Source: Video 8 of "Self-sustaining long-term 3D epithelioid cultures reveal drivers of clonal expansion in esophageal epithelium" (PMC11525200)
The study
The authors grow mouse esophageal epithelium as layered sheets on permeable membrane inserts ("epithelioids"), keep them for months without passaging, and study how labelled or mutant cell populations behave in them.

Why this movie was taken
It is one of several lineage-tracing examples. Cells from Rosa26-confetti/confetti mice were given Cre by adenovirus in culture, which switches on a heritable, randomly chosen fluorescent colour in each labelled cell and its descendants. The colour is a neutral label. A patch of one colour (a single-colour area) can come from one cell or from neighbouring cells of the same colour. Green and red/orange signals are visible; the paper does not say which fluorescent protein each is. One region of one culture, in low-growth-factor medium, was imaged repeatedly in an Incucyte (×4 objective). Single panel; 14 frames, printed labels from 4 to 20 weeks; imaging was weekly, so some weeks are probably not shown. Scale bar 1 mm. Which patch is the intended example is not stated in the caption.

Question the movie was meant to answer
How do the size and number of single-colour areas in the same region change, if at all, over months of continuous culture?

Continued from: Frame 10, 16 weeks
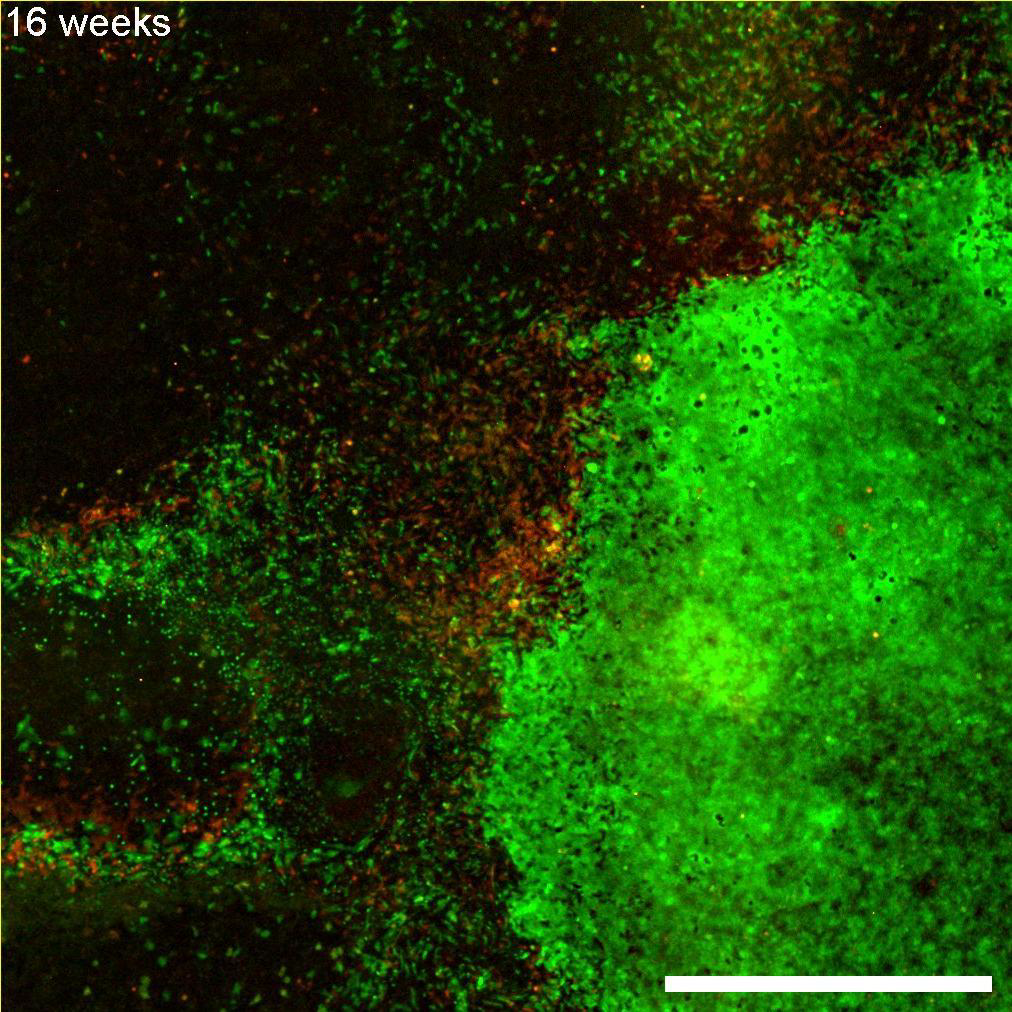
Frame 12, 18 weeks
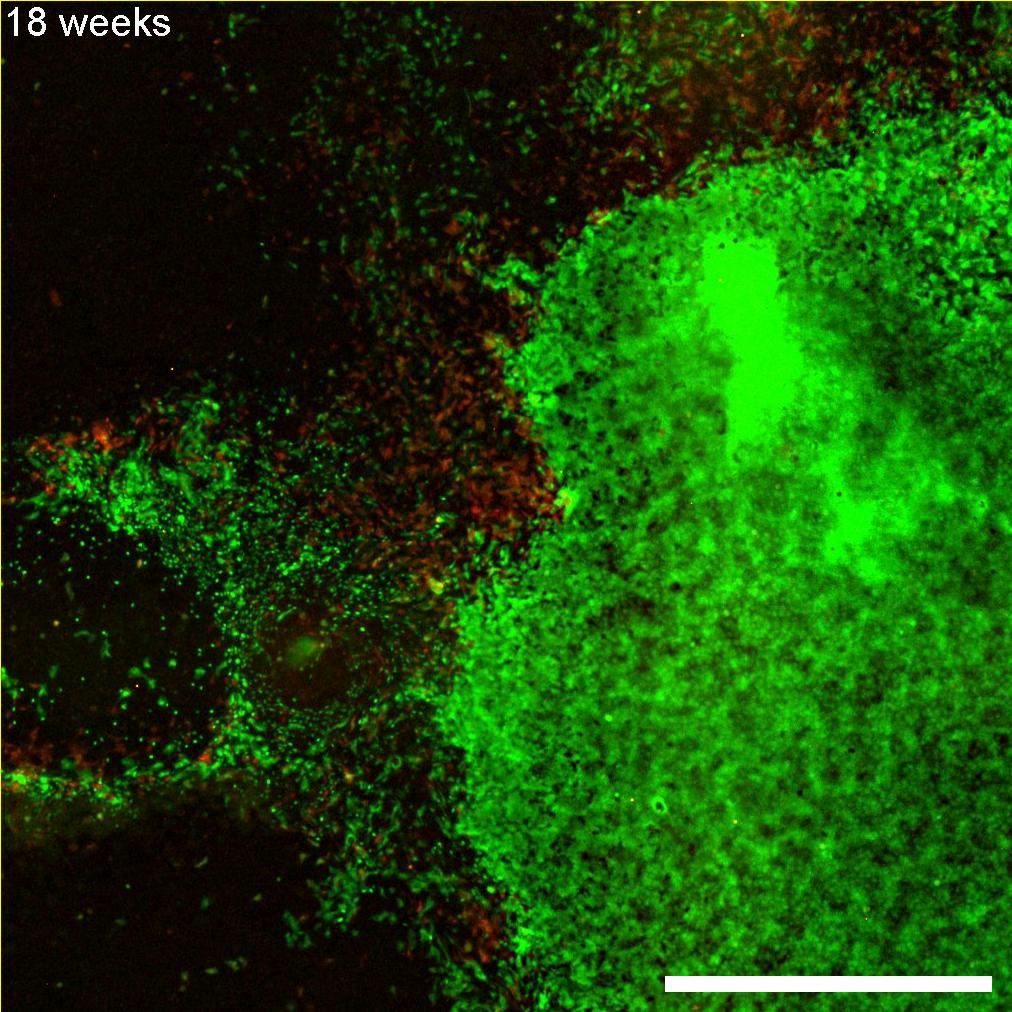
The epithelioid is still carrying its lineages as a connected sheet, and little of the GFP-like domain's outward movement here is new invasion. Its upper margin moves up about 0.35 mm, but a small tuft on the border and the red/orange remnant beside it travel 0.2 to 0.3 mm the same way. So does the small inclusion inside the domain, which is faint but still present after moving about 0.3 mm up and toward the remnant. The dark disc rises about 0.4 mm, while the strand below rises only about 0.2 mm, so repositioning the field cannot account for everything; the tissue is deforming too. The remnant persists, weakening my suggestion that it was steadily being replaced.

Inside the domain, an intensely bright spot has lengthened into a strip about 0.65 mm long, where round gaps were conspicuous at 16 weeks. Labelled layers are probably piling up or folding there, hiding the gaps; the clipped signal cannot measure expression or clone growth. Dots curving around the disc suggest that cells are arranged around a raised or detached area.

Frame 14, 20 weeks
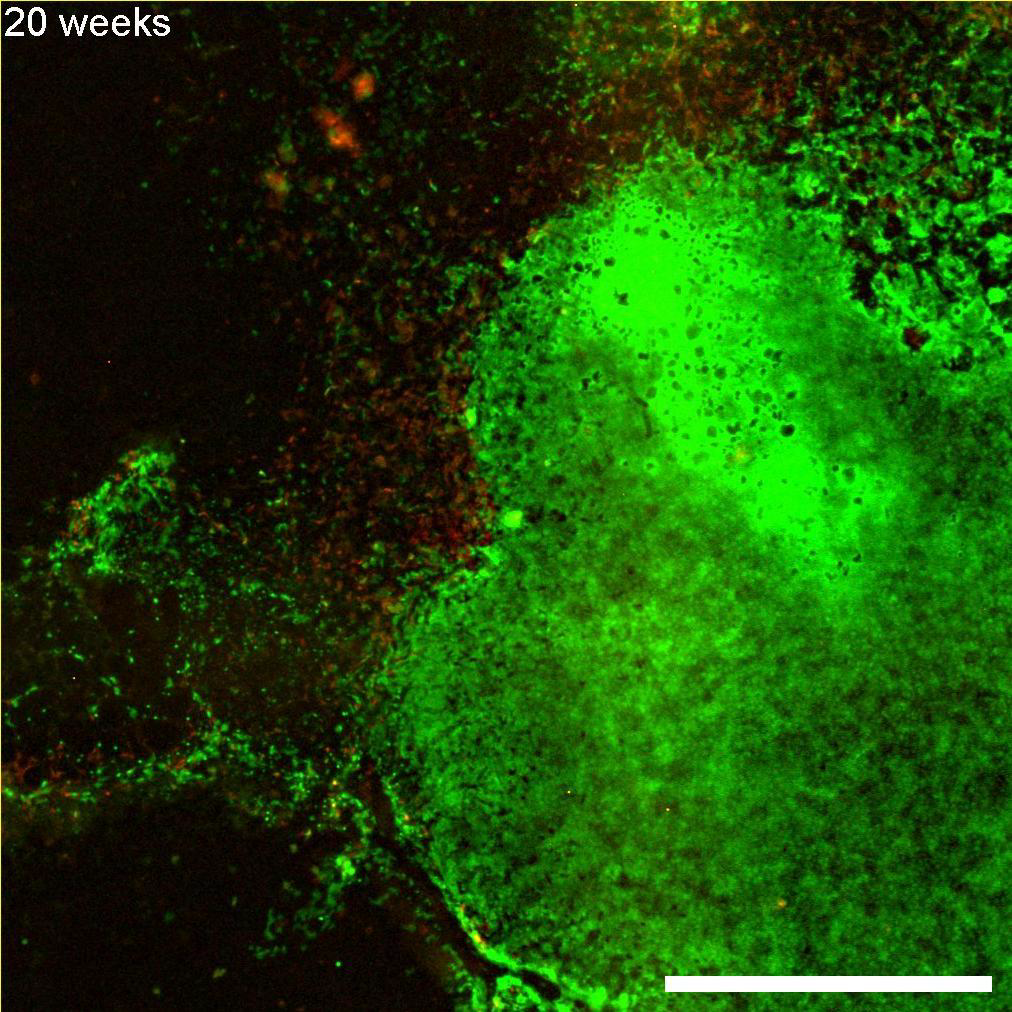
The epithelioid is still crowding tissue ahead of the large GFP-like domain, but the sheet may be losing integrity. The domain's lower flank bulges about 0.15 to 0.2 mm outward. The bright tuft at the border travels a similar distance, so again most of this is shared movement; in the wider companion movie the whole domain gains only about a twentieth in two weeks, so its growth is levelling off. The strand farther out barely shifts, so the tissue between is probably being compressed. A small dark gap lengthens into a cleft of about 0.9 mm along the lower flank. It follows the border between the domain and its neighbours, so it may be a fold, a tear or an older boundary being pulled open. The dark disc fades and the dots around it thin, so they may have been shed or buried rather than marking a stable lineage.

Within the domain, the intense strip broadens and joins its neighbour. Round gaps now pierce it, so piling up does not simply hide them; they may be vacuoles or large cells in thickened layers. The upper corner breaks into ragged islands, probably through shedding or detachment.

Over months, one label came to dominate this region, but merging and flow prevent counting it as one clone.

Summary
An epithelioid renews itself as basal progenitors divide and differentiated cells are shed, as in mouse esophagus [PMC7080751], so a lineage can spread only as others are lost. At 4 weeks the labelled lineages form a fine mosaic. By 8 weeks the mosaic has coarsened: a GFP-like domain at the edge of the region meets a broad central domain of the other label. The edge domain covers roughly an eighth of the region at 8 weeks, a quarter at 11, a third at 16 and nearly half at 20. These are shares of this field only. A wider companion movie of the same culture (Supplementary Video 7) shows the whole domain growing from about 2.5 mm² at 8 weeks to 13 at 16, then slowing to about 16 at 20. Much of its late gain here is tissue or field shifting it into view.

The front advances unevenly. The central domain grows to about 1 mm² at 8 to 9 weeks, falls to about 0.4 by 14 and survives as scattered remnants. Strands, notches and landmarks moving with the tissue suggest that cells are carried collectively as well as replaced. Labelled cells opposite the domain become sparse. By 20 weeks the domain has a thickened-looking strip, and a cleft along its border and a ragged corner suggest failing tissue integrity.

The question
The movie answers this largely for size. Single-colour areas change greatly: many small patches at 4 weeks give way to a few millimetre-scale areas at 8 weeks, then to one dominant area through 11, 16 and 20 weeks. Growth is not universal or one-way, since the central area expands and then shrinks. The lower GFP-like area of 8 weeks did not die out; it left the field and remains large in the wider movie.

Numbers fall too, less certainly. Outside the dominant area, patches larger than 0.01 mm² drop from about fifty at 4 weeks to fewer than ten from 16 weeks, more than the loss of uncovered ground explains. Exact counts depend on threshold, focus and overlying layers, and few early patches can be followed. The dominant area may descend from a same-label patch at the edge at 4 weeks, but possible merging prevents calling it one clone. Companion movies also show areas that expand, or expand and then shrink, but these few selected examples cannot establish how common each is.

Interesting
1. The GFP-like domain's sustained gain until about 18 weeks exceeds what I would expect from balanced replacement. Its cells may carry an unlabelled mutation or culture adaptation, or may simply be pushed by tissue flow. Confidence is moderate that flow contributes, low for an advantage. Sequencing these cells, measuring EdU incorporation and re-mixing them with neighbours would test this.

2. Elongated, singly dispersed cells of both labels surround the domain, most clearly at 9 and 10 weeks, without forming patches; many are shorter by 11. They could be motile or stretched keratinocytes, or recombined stromal cells from the explant. Confidence is low. Keratin, E-cadherin and vimentin staining with short-interval imaging would distinguish them.

3. Round gaps recur inside the domain, within the intense strip at 20 weeks, when the cleft also lengthens. Vacuoles, fluid pockets or large differentiated cells may form where crowded layers thicken or detach. Confidence is moderate that they are real structures, low about their identity. Confocal sections with membrane and differentiation markers, plus barrier resistance measurements, would test this.

